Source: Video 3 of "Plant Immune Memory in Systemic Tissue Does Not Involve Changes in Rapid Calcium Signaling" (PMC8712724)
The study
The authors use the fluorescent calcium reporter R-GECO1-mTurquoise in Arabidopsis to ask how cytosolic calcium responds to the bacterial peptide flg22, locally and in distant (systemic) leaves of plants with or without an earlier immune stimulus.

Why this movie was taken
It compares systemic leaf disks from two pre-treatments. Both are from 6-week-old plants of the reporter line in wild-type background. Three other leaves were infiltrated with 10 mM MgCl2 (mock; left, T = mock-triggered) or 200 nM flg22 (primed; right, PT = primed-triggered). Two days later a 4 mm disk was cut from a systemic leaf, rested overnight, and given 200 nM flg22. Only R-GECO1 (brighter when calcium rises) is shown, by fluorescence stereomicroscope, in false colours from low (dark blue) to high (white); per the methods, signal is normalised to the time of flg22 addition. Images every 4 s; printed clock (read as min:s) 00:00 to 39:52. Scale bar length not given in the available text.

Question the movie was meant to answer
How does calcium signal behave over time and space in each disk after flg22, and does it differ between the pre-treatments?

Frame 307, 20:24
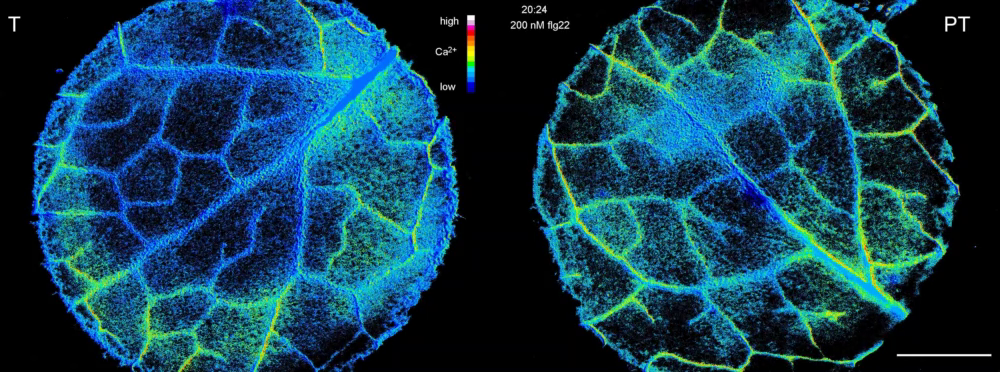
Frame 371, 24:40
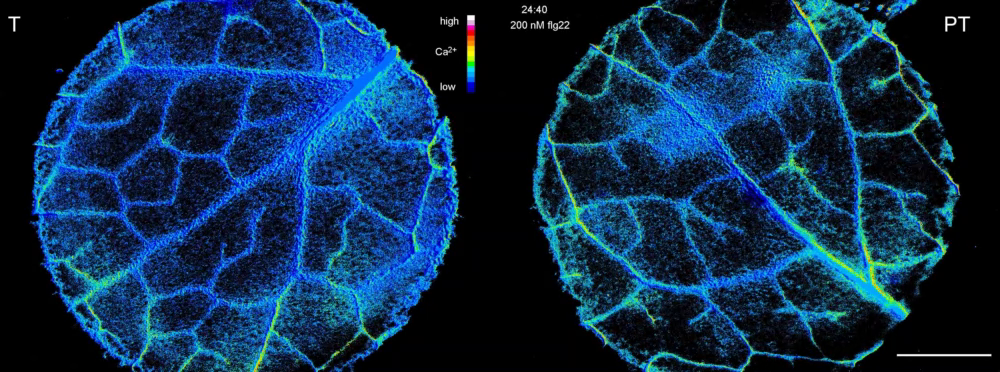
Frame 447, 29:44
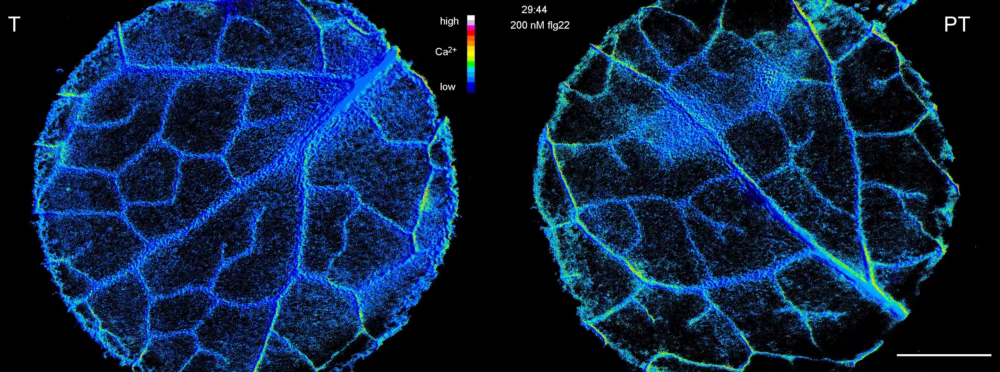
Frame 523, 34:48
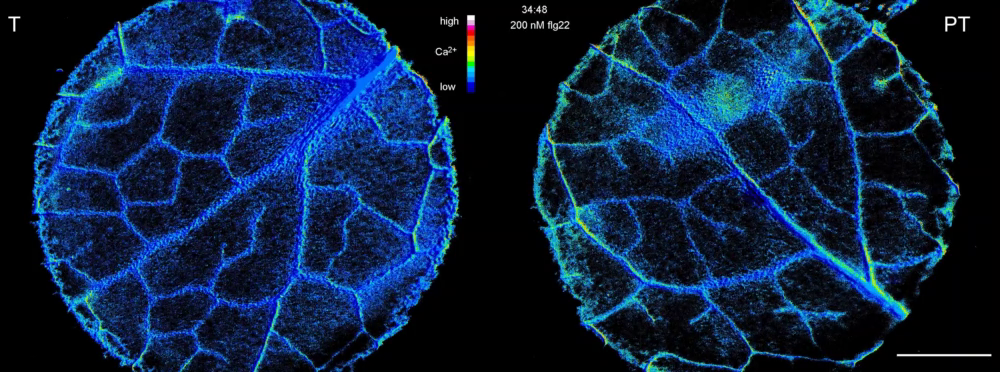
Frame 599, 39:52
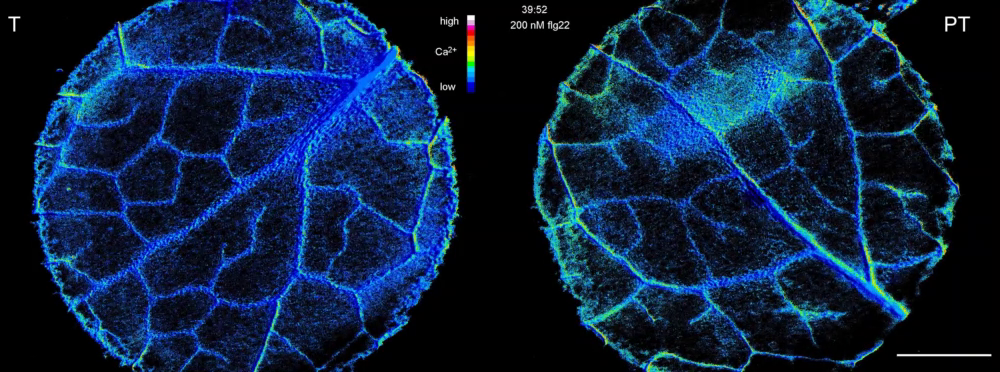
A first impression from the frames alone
A single-site second calcium pulse expands outward through tissue that had already responded and recovered. Seen: a speck near 31:24 becomes a round patch (31:52 to 35:16), then fills much of the island by 39:52. Its origin dims while cells along the main vein and the far bordering vein rise. The earlier notes estimate 0.5-1 µm/s from the 4 mm disk diameter. Known: cytosolic calcium is actively cleared, and ROS or damage peptides can trigger calcium entry in neighbours. Inference: this looks like a slow, self-limiting relay or target wave in partly desensitised cells. A steadily released diffusing trigger with local desensitisation could look similar. Nothing in the background predicts a focal pulse half an hour after a uniform dose.

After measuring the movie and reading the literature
A late calcium wave spreads from one spot
In one leaf disk, about 31 minutes after a bacterial peptide was added, a tiny spot in tissue that had already responded and calmed down lit up again and spread as a slow, roughly circular calcium wave; smaller late patches also appeared in the one comparison disk.

First, what could not be tested: whether flg22 caused this event, which cell began it, and what carried it. There are no control image series and no mutant disks, and mTurquoise was not recorded during the series. The inactive-peptide control is a flat whole-disk mean of three, in which a patch of this size could vanish.

What is seen is one clean wave in one primed disk. flg22 makes most cells of both disks raise calcium within minutes, and by 25-30 min most are quiet. A point in a vein-bounded island beside the main vein then fires a second time. It is far above background by frame 464 (30:52) and grows from about 43 to 375 um equivalent radius by the end. All eight sectors show ordered arrival, at 0.8-1.2 um/s over the first 200 um and mostly slower later. The centre peaks near frame 494 and fades while outer cells stay raised. The disk does not move or lose focus.

The first reader is largely right. The start is about 30 s earlier, the eastern vein began separately ahead of the front, and late patches occur elsewhere: 9 candidates in the mock disk and 20 in the primed one. Of three rim sites measured, two (one per disk) kept moving outward as their centres faded; the third collapsed. With one disk per pre-treatment, nothing ties the event to priming.

The starter nearly repeats its first rise (94% on a display index that is not linear in calcium); the island regains about a quarter. Height falls with distance, which speaks against a fully self-renewing relay. Linear growth fits better at two of three thresholds but needs a start before anything is visible; square-root growth starts at the right time. Relay and diffusion therefore remain open.

The best explanation is a local intercellular calcium wave of a known class. The nearest paper shows concentric waves from touched trichomes at 1.0 um/s. Wound and touch waves in seedlings also slow with distance, consistent with diffusing amino acids, but start several times faster. A trichome, a dying cell, glue contact or a late flg22 oscillation could have begun this one.

The paper mentions 'occasional local spots' and cites this movie; its figures of this experiment show the first 13 min or whole-disk averages. What remains new is an unprovoked slow wave through tissue that had already responded to flg22 and recovered. The next test is to count late foci in disks given inactive peptide, and in glr3.3, rbohd and trichome-less lines.

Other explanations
1. Spontaneous or mechanical start (trichome, adhesive, dying cell) unrelated to flg22, about 45%; compatible with the wave class above. For: glued disk, one locus, trichome-like speed. Against: late patches in both disks, though with n=2 disks, no pre-stimulus frames in this movie and no control images this is weak. The inactive-peptide control is a flat whole-disk mean of n=3, which could hide a patch of a few percent of the disk.
2. Active relay (calcium/RBOHD): undecided. For: linear fit better at 2 of 3 thresholds. Against: slowing, falling height with distance, implausible fitted start. A faster early focus in the same disk fits linear better (R2 0.95 against 0.78, 1.6 um/s) but merged with neighbours.
3. Late flg22 delivery, about 10%. For: the area around the origin was among the latest in its disk to respond first (half-rise 6.1-7.5 min; median 3.4, 95th percentile 6.6). Against: it had responded and recovered.
4. Focus, movement or normalisation artefact, under 3%. No mTurquoise series exists for a ratio.
5. Damped oscillation: possible for the starter, but does not give ordered arrival.

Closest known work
Nearest: PMC8904797 (opened): concentric calcium waves from touched trichomes at 1.0 um/s, after a rise at the trichome base. Same: point start, geometry, speed. Differs: deliberate touch, no prior flg22. 
PMC9586480 (opened): local wound and touch waves that slow, GLR3.3-dependent, RBOHD-independent, glutamate D=116 um2/s. Differs: starts at 7.5-11.8 um/s, deliberate stimulus, cotyledons.
PMC8712724 (source, opened): local spots named, not analysed.
PMC8592504 (opened at matching passages): R-GECO1 flg22 transient in leaves; no late wave in those passages.
PMC6943698, PMC12187931: abstracts only. Keinath et al. 2015 known only through the source paper.
Left as new: one unprovoked wave of this kind crossing tissue about 31 min after flg22, when that tissue had already responded and recovered.

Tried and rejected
First colour decode (nearest palette colour) fitted poorly; replaced by hue x brightness. First radial analysis used a biased origin (740,91) and is discarded; repeated at (726,98) in a check. Relay against diffusion: undecided. Late firing special to priming: not supported, patches in both disks. My earlier wording that the spot stays still for a minute before growing is withdrawn: it grows slowly from the start (43 to 66 um in 40 s), so the likeness to the trichome-base pause is weak. The claim that three rim sites all spread is narrowed to 2 of 3; their radii are not limited to connected pixels and may include neighbours. Drift and repeated frames rejected.

